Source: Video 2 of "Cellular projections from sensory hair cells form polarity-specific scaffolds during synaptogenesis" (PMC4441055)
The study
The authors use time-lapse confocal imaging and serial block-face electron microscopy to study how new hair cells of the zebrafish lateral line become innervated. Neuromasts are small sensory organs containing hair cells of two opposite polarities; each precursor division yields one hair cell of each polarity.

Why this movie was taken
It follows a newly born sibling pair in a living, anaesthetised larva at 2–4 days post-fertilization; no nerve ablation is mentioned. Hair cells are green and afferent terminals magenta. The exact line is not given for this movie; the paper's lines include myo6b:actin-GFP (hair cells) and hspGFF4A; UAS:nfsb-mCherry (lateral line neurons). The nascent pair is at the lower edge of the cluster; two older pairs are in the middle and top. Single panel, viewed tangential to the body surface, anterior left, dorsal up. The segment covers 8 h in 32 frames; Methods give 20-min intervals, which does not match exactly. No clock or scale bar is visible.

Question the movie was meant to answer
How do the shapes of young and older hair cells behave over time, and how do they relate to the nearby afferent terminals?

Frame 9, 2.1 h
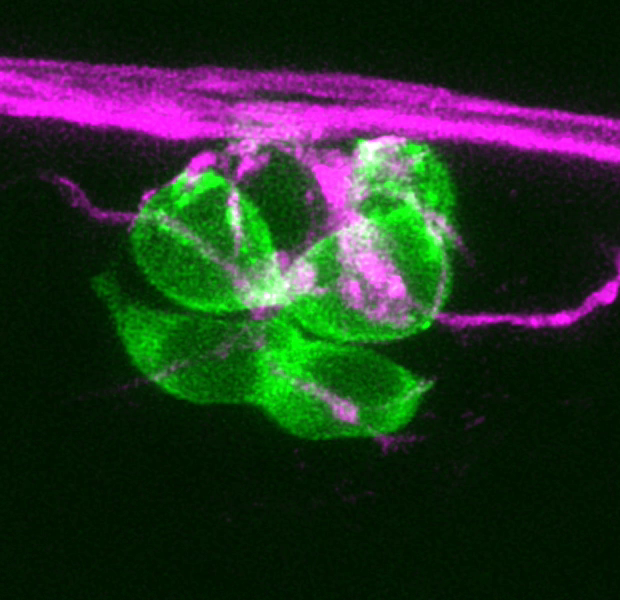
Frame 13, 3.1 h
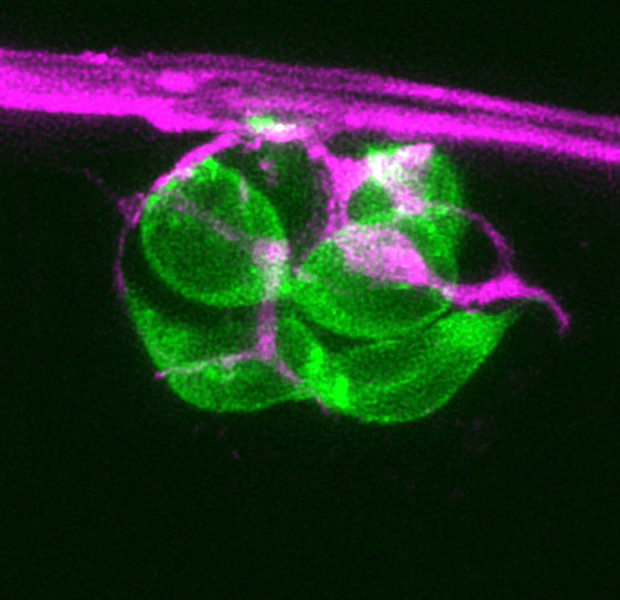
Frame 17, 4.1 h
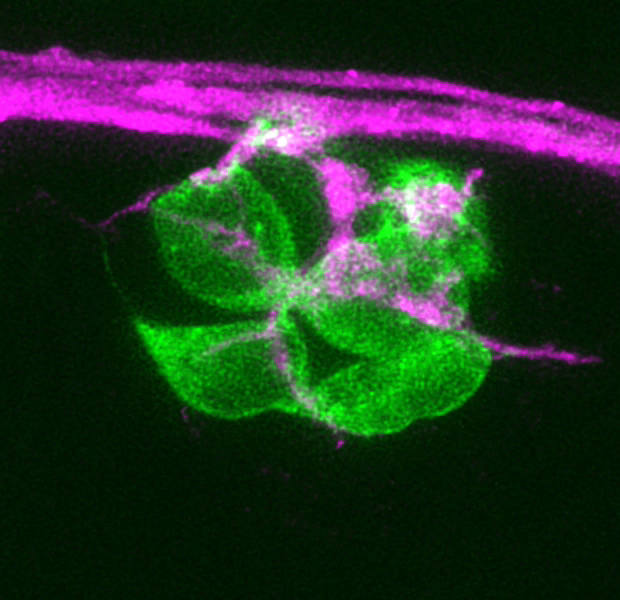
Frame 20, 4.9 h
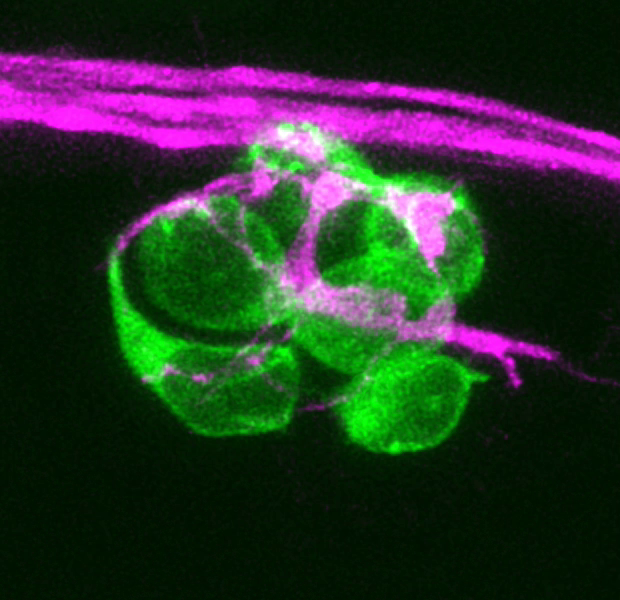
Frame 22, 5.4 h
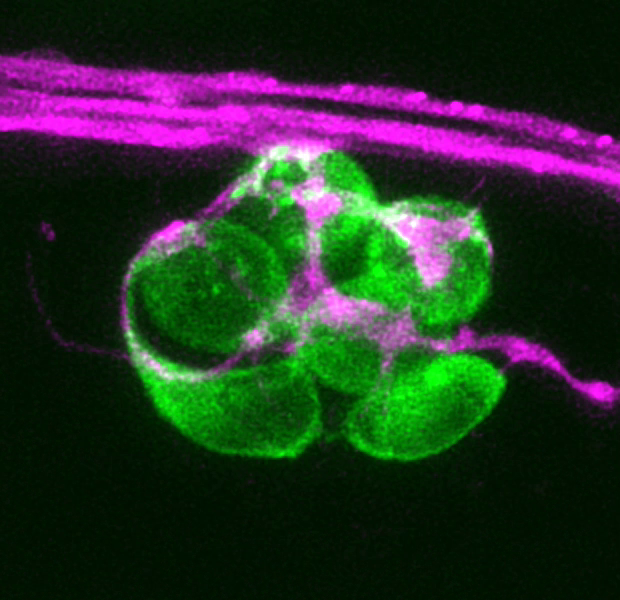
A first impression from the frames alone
The anterior sibling reaches three times along almost the same arc while keeping an unlabelled crescent between itself and the older cell. Seen: projections at about 2.1-2.8, 3.9-4.1 and 4.4-5.4 h follow nearly the same curved route. A dark crescent of fairly even width separates the route from the anterior older cell in each round, so the projection does not seem to crawl on that cell's surface. The route is re-used after the projection has shrunk to a stump or thread. Established: unlabelled support cells surround lateral line hair cells. Inference: a support cell or basal lamina boundary may act as a rail that sets the route, rather than the target afferent alone. A residual thread left after the second reach could also guide the third. The notes describe the repetition but not the stand-off gap.

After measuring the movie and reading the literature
Young sensory cell reaches around an unlabelled gap
In one zebrafish larva a newly born hair cell reached around an older hair cell two or three times across an unlabelled gap, but the gap was uneven and the path was not identical each time, and what steers the path was not tested.

A new hair cell in the zebrafish lateral line sends out an arm that bends around an older hair cell. The first reader saw three reaches along one arc, held off the older cell by an even dark crescent, and proposed a hidden rail. The tests a rail needs (support-cell label, depth, ablation) cannot be run here, so cause is untested.

The crescent is real in this one cell. It is present in all seven frames where a solid arm wraps the older cell, about 0.4-1.9 um wide. The movie is a stack projection, so a dark strip means no labelled cell there within the imaged depth. The gap exists before the long arm, in frame 7, and a wider one is seen in Video 3.

The stronger claims do not hold. Width varies 2.8-fold within frame 10 and at one angle falls from 1.84 to 0.83 um by frames 20-22. Two of three reaches look alike; the second is a faint sheet with an outer thread that runs into the third. Frame 21 repeats frame 20. Neither other live neuromast movie shows repeated same-arc reaches.

Does the nerve set the route? A nerve branch covers most of the far-side sector in 13 of 14 frames, and the arm's tip is within 0.5 um of nerve signal in 9 of 14. But control points at the same radius are nearly as close (mean rank 0.40, chance about 0.5), so this is weak evidence for targeting. Nerve signal covers only 0-4% of the curve as the first reach starts, 77-100% in frames 12-14, then 0-12% in frames 15-17. The arm therefore comes first and the nerve follows, at least in reach one, which agrees with the authors' scaffold model. It leaves the arm's own path unexplained.

The authors report that arms leave the same two or three sites, barely touch mature hair cells, and that exhaustive EM reconstruction found no other structure that appeared to shape them. Supporting cells are known to separate hair cells. I infer that such tissue fills the crescent as a passive boundary. Without nerves, the Video 6 arm points outward and changes direction, weakening a rail sufficient alone, though in one animal.

Fig. 2A appears to show this neuromast with arc and crescent visible. What remains new is a measured gap and imperfect route re-use in one cell: a small detail of a published behaviour. The rail-like channel stays possible at about 12-15%.

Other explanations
1. Support cell or basal lamina as an instructive rail (about 15%). For: gap present before the arm; gap in Video 3; no afferent on the curve before the first reach, so an afferent cannot be its first track. Against: variable width and route; second reach partly enters the crescent; the authors' exhaustive EM reconstruction found no other structures that appeared to play a role in genesis or structure of projections. The basal lamina lies beneath the organ, a poor candidate.
2. Residual thread guides regrowth (about 15%). For: green thread in frame 17 before regrowth in 18-19. Against: no thread visible in frame 14 before reach two; the interval of 13-20 min cannot separate thickening from regrowth.
3. Afferent filament as the track for later reaches (about 10%). For: it covers 77% of the curve in frames 13-14. Against: 0-12% in frames 15-17, just as the second reach forms.
4. Optical artefact (under 5%). Against: dark in full projection, in two animals with afferents. Relative depth is unknown.
Without afferents (Video 6), the arm points outward and changes direction, curling down late with a gap. This weakens a rail sufficient alone, but it is one animal with a different arrangement.

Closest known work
PMC4441055 (source, opened): nearest. Same projections, fixed emergence sites, minimal contact with mature hair cells, and the arc and crescent visible in Fig. 2A. Left as new: only the measured gap and an imperfect route re-use in one cell. PMC5997450 (opened by passages): hair cells separated by supporting cells, which also bound the perisynaptic compartments; static EM. PMC11318972 (opened by passages): considers afferent loops arising from navigation of spaces between hair and support cells, but argues that is not the whole account; axons, not hair-cell arms. PMC7672226 (opened by passages): glial precursors and neurites as scaffold in mouse cochlea; different tissue.

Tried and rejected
Automatic rim fits, replaced by seeded circles. Even width: rejected. Three identical reaches: 2 of 3 at most. Gap made by the arm: rejected, present in frame 7. My own earlier idea that the nerve supplies the curve: rejected for reach one, since occupancy is 0-4% in frames 8-9; and tip targeting is only weakly better than control. Video 5 samples show outer cells and kinocilia only; Video 1 slices show packed tissue but no traced arm. Literature searches showed no report of repeated same-route hair-cell projections; a word search of titles and abstracts cannot exclude one.

